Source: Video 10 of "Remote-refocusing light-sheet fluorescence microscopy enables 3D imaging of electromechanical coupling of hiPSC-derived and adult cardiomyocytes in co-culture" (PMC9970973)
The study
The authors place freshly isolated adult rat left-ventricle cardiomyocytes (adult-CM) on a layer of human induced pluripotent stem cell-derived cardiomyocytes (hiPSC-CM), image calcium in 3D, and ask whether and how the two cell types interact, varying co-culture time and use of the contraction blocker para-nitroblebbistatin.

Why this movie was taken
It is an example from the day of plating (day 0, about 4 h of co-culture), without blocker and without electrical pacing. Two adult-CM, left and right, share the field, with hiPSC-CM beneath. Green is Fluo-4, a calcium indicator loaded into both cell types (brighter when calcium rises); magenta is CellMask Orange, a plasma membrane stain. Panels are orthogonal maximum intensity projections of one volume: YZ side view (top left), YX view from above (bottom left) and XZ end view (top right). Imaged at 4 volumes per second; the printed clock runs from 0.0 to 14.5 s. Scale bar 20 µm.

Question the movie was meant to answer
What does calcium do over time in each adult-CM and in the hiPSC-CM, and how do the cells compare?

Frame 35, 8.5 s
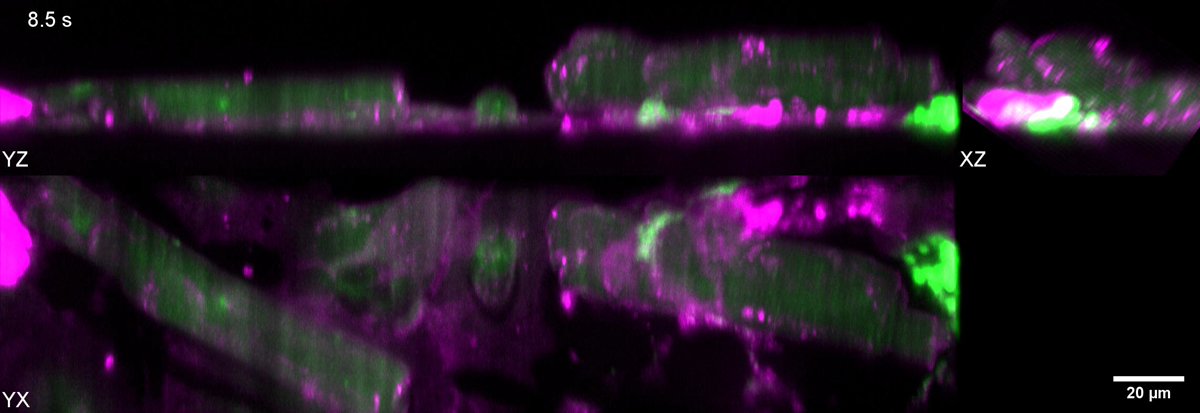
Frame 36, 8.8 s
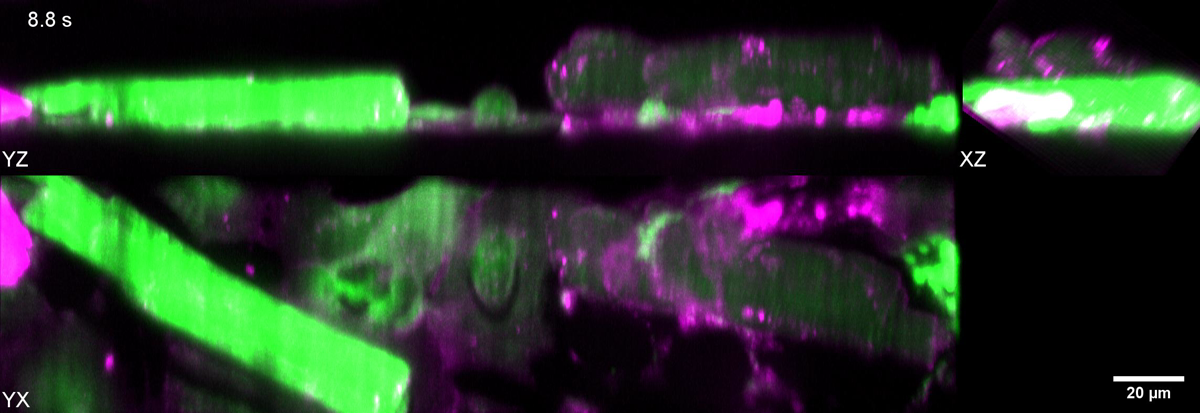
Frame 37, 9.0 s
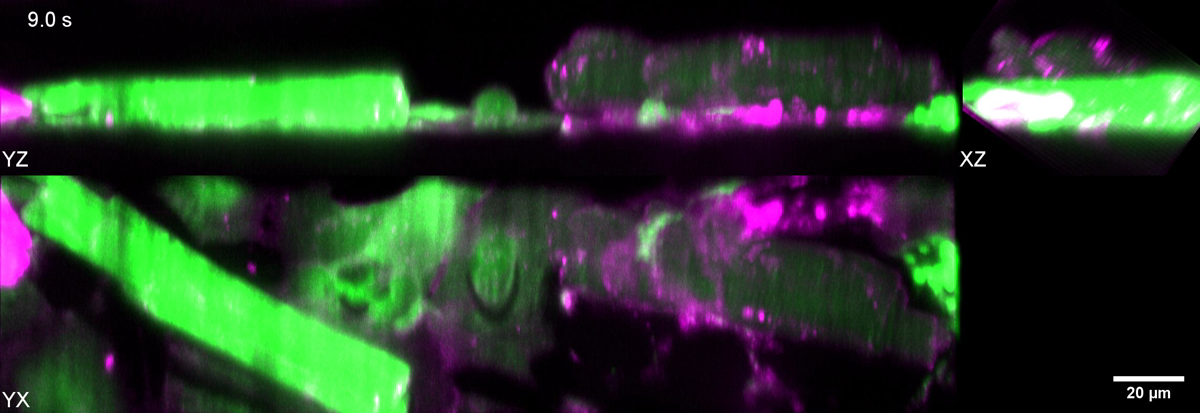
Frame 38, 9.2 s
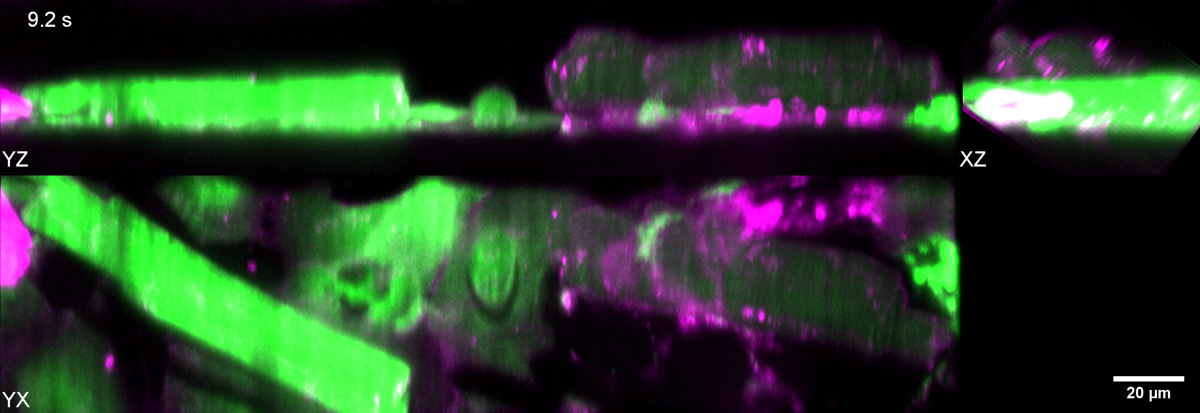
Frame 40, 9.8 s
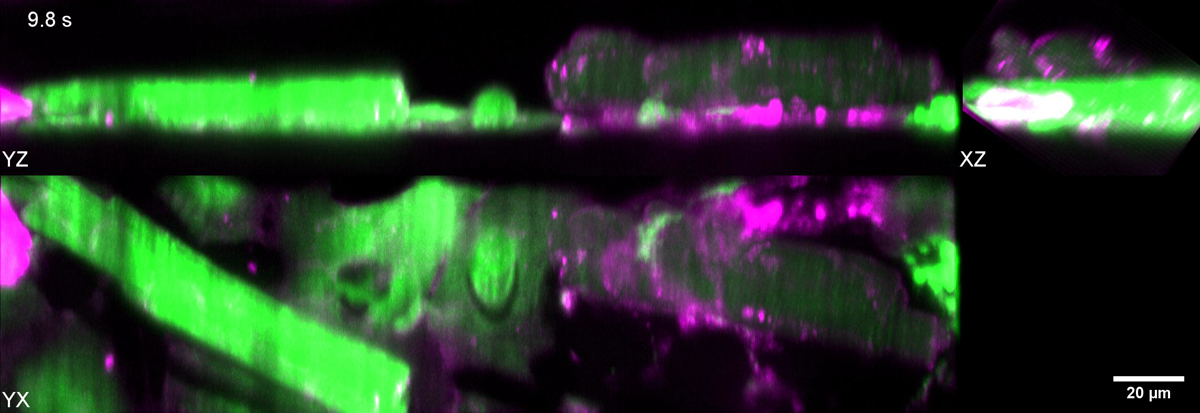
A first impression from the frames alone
Right adult stays silent during the shared beat although it still makes local releases. Seen: the right adult shows no transient from 8.8 s onward, while cells near both its ends brighten. It makes single-volume spots before the beat (for example 3.5 and 4.5 s) and after it (for example 10.2, 13.5 and 14.5 s). Inference: its store and release channels work, so the block is probably in coupling or membrane excitability. The two adults in one field then act as a natural comparison of coupled and uncoupled cells.

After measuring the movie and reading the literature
One sparking adult heart cell misses the beat
In the single beat recorded, the human cell layer and one of two adult rat heart cells flash with calcium together while the second adult cell does not, although it keeps making tiny local calcium releases, and the source paper already says so.

Three tests would decide why this cell is silent, and none can be run on the file: stimulating it directly, recording its voltage, and looking for junctions. Only one beat was recorded. What follows rests on 1 of 2 adult cells in 1 of 1 beats.

The observation holds. The human cells and the left adult brighten in frame 36. The right adult's body goes from 48.7 to about 50 counts while the layer beside it goes from 17 to 107. Its main change is a slow ramp with the same slope before and after the beat. Movement, saturation and missing dye do not explain this.

The local releases are real. In the right adult, 74 spot pairs coincide in the top and side views, against 3-8 when frames are shifted; 50 bright spots stand against 1 dark one; and 10 of 12 strong ones lead their site in Video 11. They look like calcium sparks, though four volumes a second cannot time one. Sparks imply a loaded store and working release channels. They say nothing about whether the membrane can fire, so coupling and excitability remain two live causes. The paper's counts favour coupling: adult transients under pacing in 20 of 21 day-0 fields, but only 4 of 21 coupled. They cannot be pinned on this cell, because its field holds two adults.

Two measurements cut against a simple story. First, the cell is not perfectly flat: its left tip steps up 5.3 counts on 55, beyond any beat-free window, and its right tip 2.4 on 37. Both tips lie by responding cells, so this could be stray light or a weak local response; unresponsive objects gave inconsistent answers. Second, the two adults are not a matched pair. Under the right one, all 14 columns of bed between the tips stay unresponsive, while the same measure finds large rises in the exposed layer. A lack of beating partners below might explain the silence, but its ends do meet responding cells, so I give this 20%.

The finding itself is in print. The paper says that both adults spark, only the left has the transient, the right has a minor baseline rise, and it is close to the layer but not coupled. Supplementary Figure 8 plots it. Silence is also common: only 47 of 137 untreated day-0 adults had transients. No second clear case came from 4 independent movies. The nearest separate paper opened, PMC3338611, reports sparks in isolated adult cells. What is left is a description of one unresponsive bed, with no proven role.

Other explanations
1. Poor excitability of the right cell (depolarised, calcium loaded, injured), about 25%. For: steady rise and irregular membrane; sparks do not test membrane channels. Against: intact shape, sparking throughout, population pacing data. The left adult also ramps before its beat (0.63/s), so the ramp does not single out the right cell.
2. The left adult fired by itself and drove the layer. Not excluded: both rise in the same 0.25 s volume. It does not explain the right cell's silence.
3. A real partial response at the tips, overlapping with the best guess, about 25%. For: both tips that overlie responding cells step up beyond control windows and the left rise fades along the cell. Against: stray light gives the same pattern. My stray-light control is weak: of unresponsive objects, one edge near the layer rises 3.6 after correction of bleaching, but its uncorrected step is 0.55; another gives 6.4 within a noisy null; and one at x715, far from the responding layer, gives 8.6, which stray light from it does not explain. The empty gap is about 80% clipped at zero. Open.
4. Saturation, projection hiding or missing dye: rejected (0% saturated in the right body, a maximum projection would show a rise, sparks prove the dye reports).

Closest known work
PMC9970973, the source (opened): same cells, sparks, silence, baseline rise and 'not coupled'. Left as new: only that the bed under most of the right adult does not respond.
PMC3338611 (opened, passages): nearest separate paper. Sparks in isolated adult mouse myocytes and uncoordinated transients in non-contacting neonatal cells; same point that local release needs no coupled neighbour; differs in species, no co-culture, and that connexin blockers reduce sparks.
PMC9971815 (opened, passages): same group, sparks in rat ventricular myocytes by light sheet, no co-culture.
PMC12740972 (not opened, search listing only): ventricular cell pairs, background.

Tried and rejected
My first draft took the left-tip rise as stray light; a step test against beat-free windows showed the control objects are inconsistent, so that is now open. Video 11's colours could not separate tip from layer. Spark rate step at the beat: not seen. Motion: under 0.5 px. First transfer of spots to Video 11 used an unfitted scale and was replaced. Background spot counts outside cells were meaningless because the zero-clipped noise gives a tiny threshold. Widefield day-0 adults were not scored.

